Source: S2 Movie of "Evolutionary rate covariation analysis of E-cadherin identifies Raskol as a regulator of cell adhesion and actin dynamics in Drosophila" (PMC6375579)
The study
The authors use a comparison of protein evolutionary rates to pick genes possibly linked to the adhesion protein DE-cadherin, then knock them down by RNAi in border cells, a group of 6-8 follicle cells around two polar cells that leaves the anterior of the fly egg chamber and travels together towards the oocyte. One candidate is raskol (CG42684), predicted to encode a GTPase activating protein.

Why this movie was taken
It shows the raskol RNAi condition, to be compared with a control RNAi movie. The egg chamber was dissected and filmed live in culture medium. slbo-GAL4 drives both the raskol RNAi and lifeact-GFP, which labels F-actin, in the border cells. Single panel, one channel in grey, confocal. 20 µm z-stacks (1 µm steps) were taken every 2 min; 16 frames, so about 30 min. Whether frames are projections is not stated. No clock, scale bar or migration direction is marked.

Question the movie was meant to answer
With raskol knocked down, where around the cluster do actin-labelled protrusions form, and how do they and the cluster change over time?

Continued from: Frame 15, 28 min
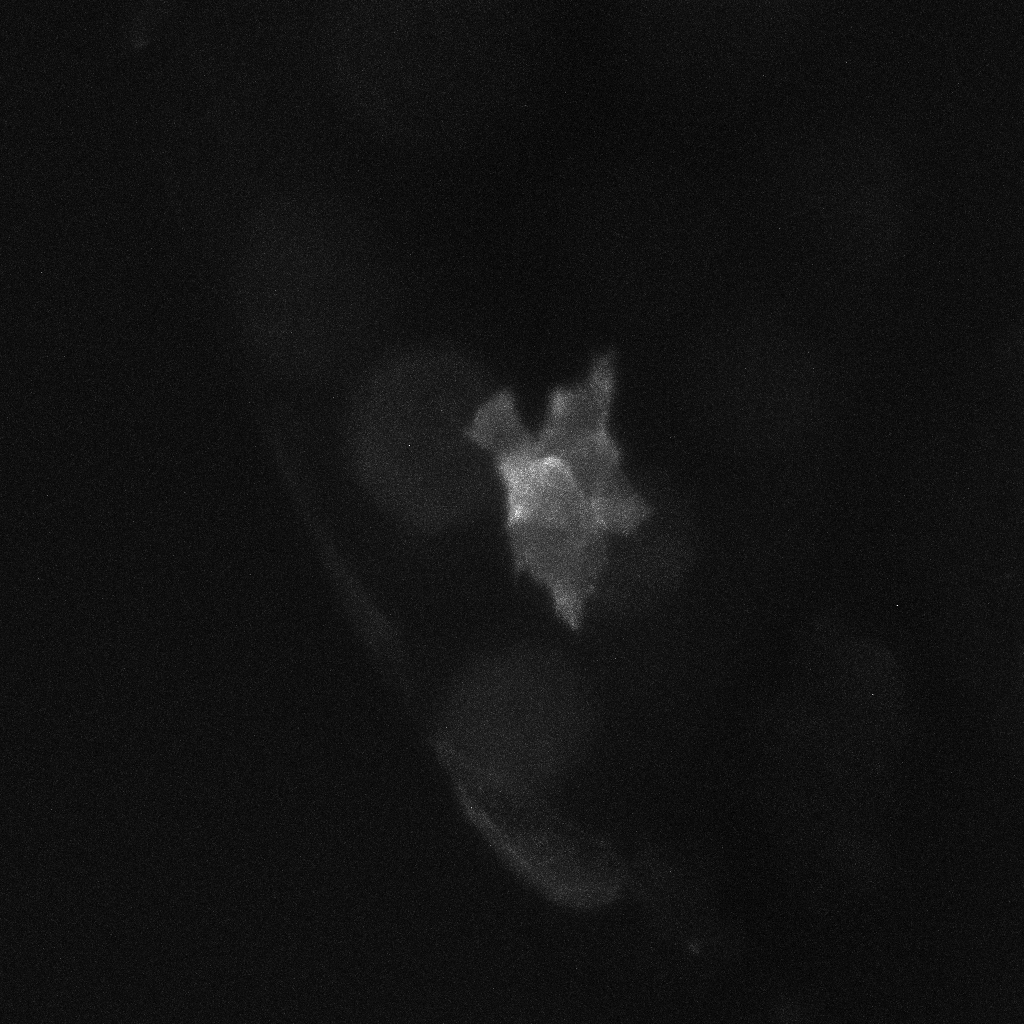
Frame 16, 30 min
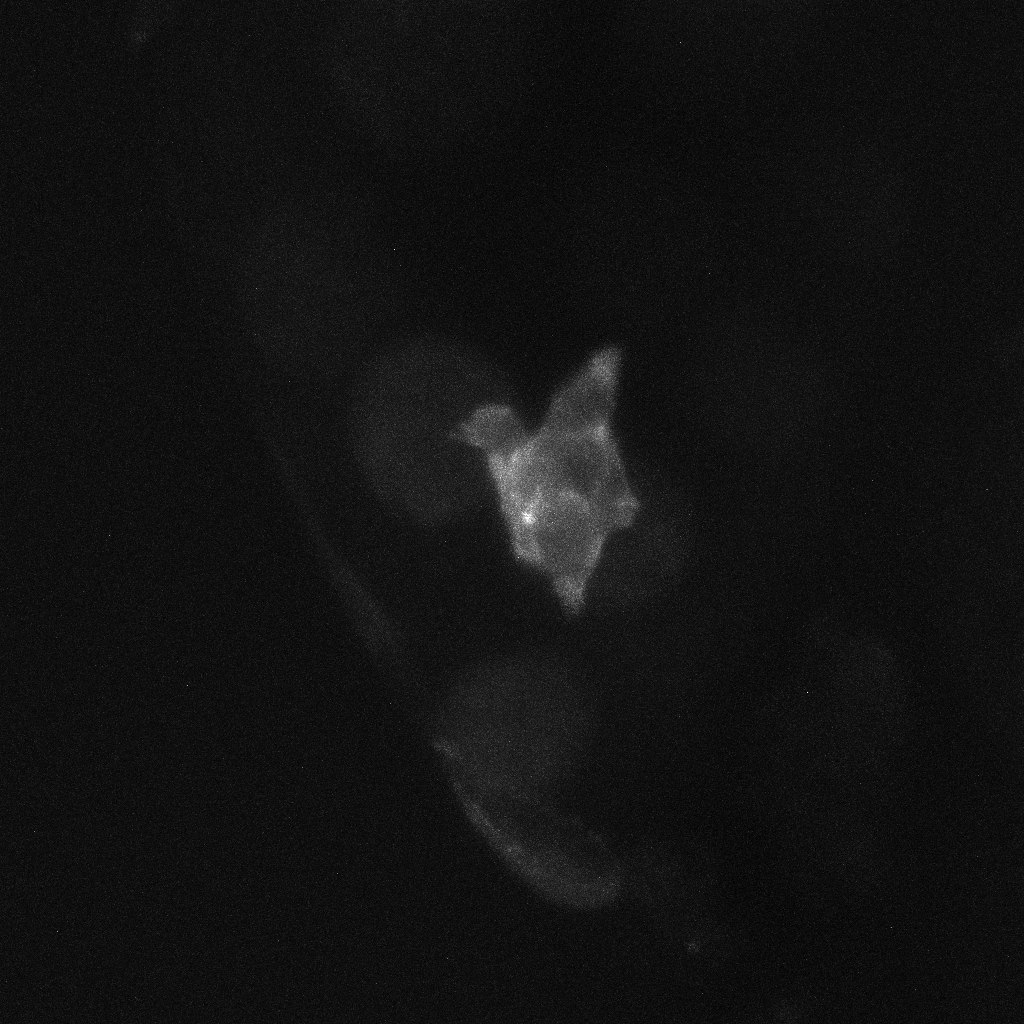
The border cells end the movie still without a single leader, though the front cell consolidates. Its two branches give way to one broad, tapered protrusion with F-actin concentrated at the tip, probably because the side branch was absorbed or the cleft filled in. The tip itself gains little ground. The second front arm loses its forward corner and points sideways over the epithelium-side nurse nucleus, while the opposite-flank wedge shrinks to a knob.

The rear tail shortens slightly, which weakens my idea of firm anchorage, but the two flanking nurse nuclei drift the same way, so only part of this is retraction. Inside, F-actin brightens at a focus on the epithelium-facing side, and the arc now lies further back, between two dim areas. Central contacts may be rearranging, or focus may have changed.

Over 30 minutes the cluster stayed cohesive and kept growing side and rear protrusions, yet it advanced: from 6 min, after the early tissue shift, its body moved about a third of a cluster diameter away from the anterior tip. In the study's control movie, clear protrusions stay on the side facing the oocyte. The contrast fits Raskol helping to confine protrusions, rather than being needed for all forward movement.

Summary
Border cells travel by building Rac-driven actin protrusions towards oocyte signals, gripping nurse cells through DE-cadherin and pulling polar cells along. Raskol, as a predicted GTPase activating protein, should restrain a small GTPase; the movie does not identify which one.

At 0 min, actin-rich spikes crowd the presumed front and the epithelium-facing flank, with two tails behind. By 8 min the tails have largely drawn in, and a lead protrusion, a second front arm and a forked flank protrusion coexist. At 16 min the lead is longer, with rivals still beside it and a smooth rear. By 24 min the epithelium-facing protrusion is gone, but the second arm is forked, the opposite flank carries a protrusion and the rear is pointed. At 30 min the lead is broad and furthest forward, level with the far edge of the epithelium-side nurse nucleus.

Most of the body's shift in the first 6 min is shared by nurse nuclei. From 6 to 30 min the body advances about a third of a cluster diameter away from the nearly still anterior tip, mostly after 16 min. The rear draws in by 10 min and then holds, so the cluster also stretches, its front-to-rear length growing about 1.4-fold from 12 to 30 min. It stays cohesive.

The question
With raskol knocked down, actin-labelled protrusions form at the front, on both flanks and at times at the rear, usually several at once. Front bias remains: the lead site persists and gains ground, although its tip repeatedly collapses and rebuilds. The second arm lasts from 6 to 30 min and is often as long as the lead or longer, whereas flank and rear protrusions come and go.

The control cluster differs in place more than in progress. It has one thin protrusion facing the oocyte, withdraws it to a nearly smooth outline by 10 min, then extends two or three from 22 min, all on the oocyte side; elsewhere it shows only small bumps. Lead turnover is therefore normal, while large flank and rear protrusions are not seen there. In other control clusters, small side protrusions do occur, but long ones are kept to the leader (PMC6718686). The control moves about a third of its diameter in 30 min, so this knockdown cluster is not clearly slower.

The movie answers where and when protrusions form, in this plane or projection. The oocyte's direction is inferred, and one cluster per condition cannot establish how often Raskol loss causes this.

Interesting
1. The second front arm persists beside or over a nurse nucleus from 6 to 30 min. It may follow a nurse-cell junction and compete for traction, yet the body advances despite it. Its persistence is clear; the competition is a guess. Test: a nurse-membrane marker, then laser cutting of the arm or local photo-inhibition of Rac, watching whether the lead advances faster.

2. A bright F-actin focus appears within the cluster at 12, 16, 20, 24 and 30 min in different places. It could mark tension or remodelling at contacts with polar cells. I am moderately sure the foci are real, less sure they are one structure. Test: film DE-cadherin and myosin with a polar-cell marker in full z-stacks.

3. The rear holds from 10 min while the front and body move on, and it changes from smooth to pointed. Rear release or contractility may be limiting, although focus could contribute. Meanwhile the epithelium-side nurse nucleus slides back from 12 to 24 min, partly with the nearby epithelium; whether the cluster displaces it is unknown. My confidence in a rear defect is low to moderate. Test: track border cell nuclei against nurse nuclei with a myosin reporter, in control and knockdown.

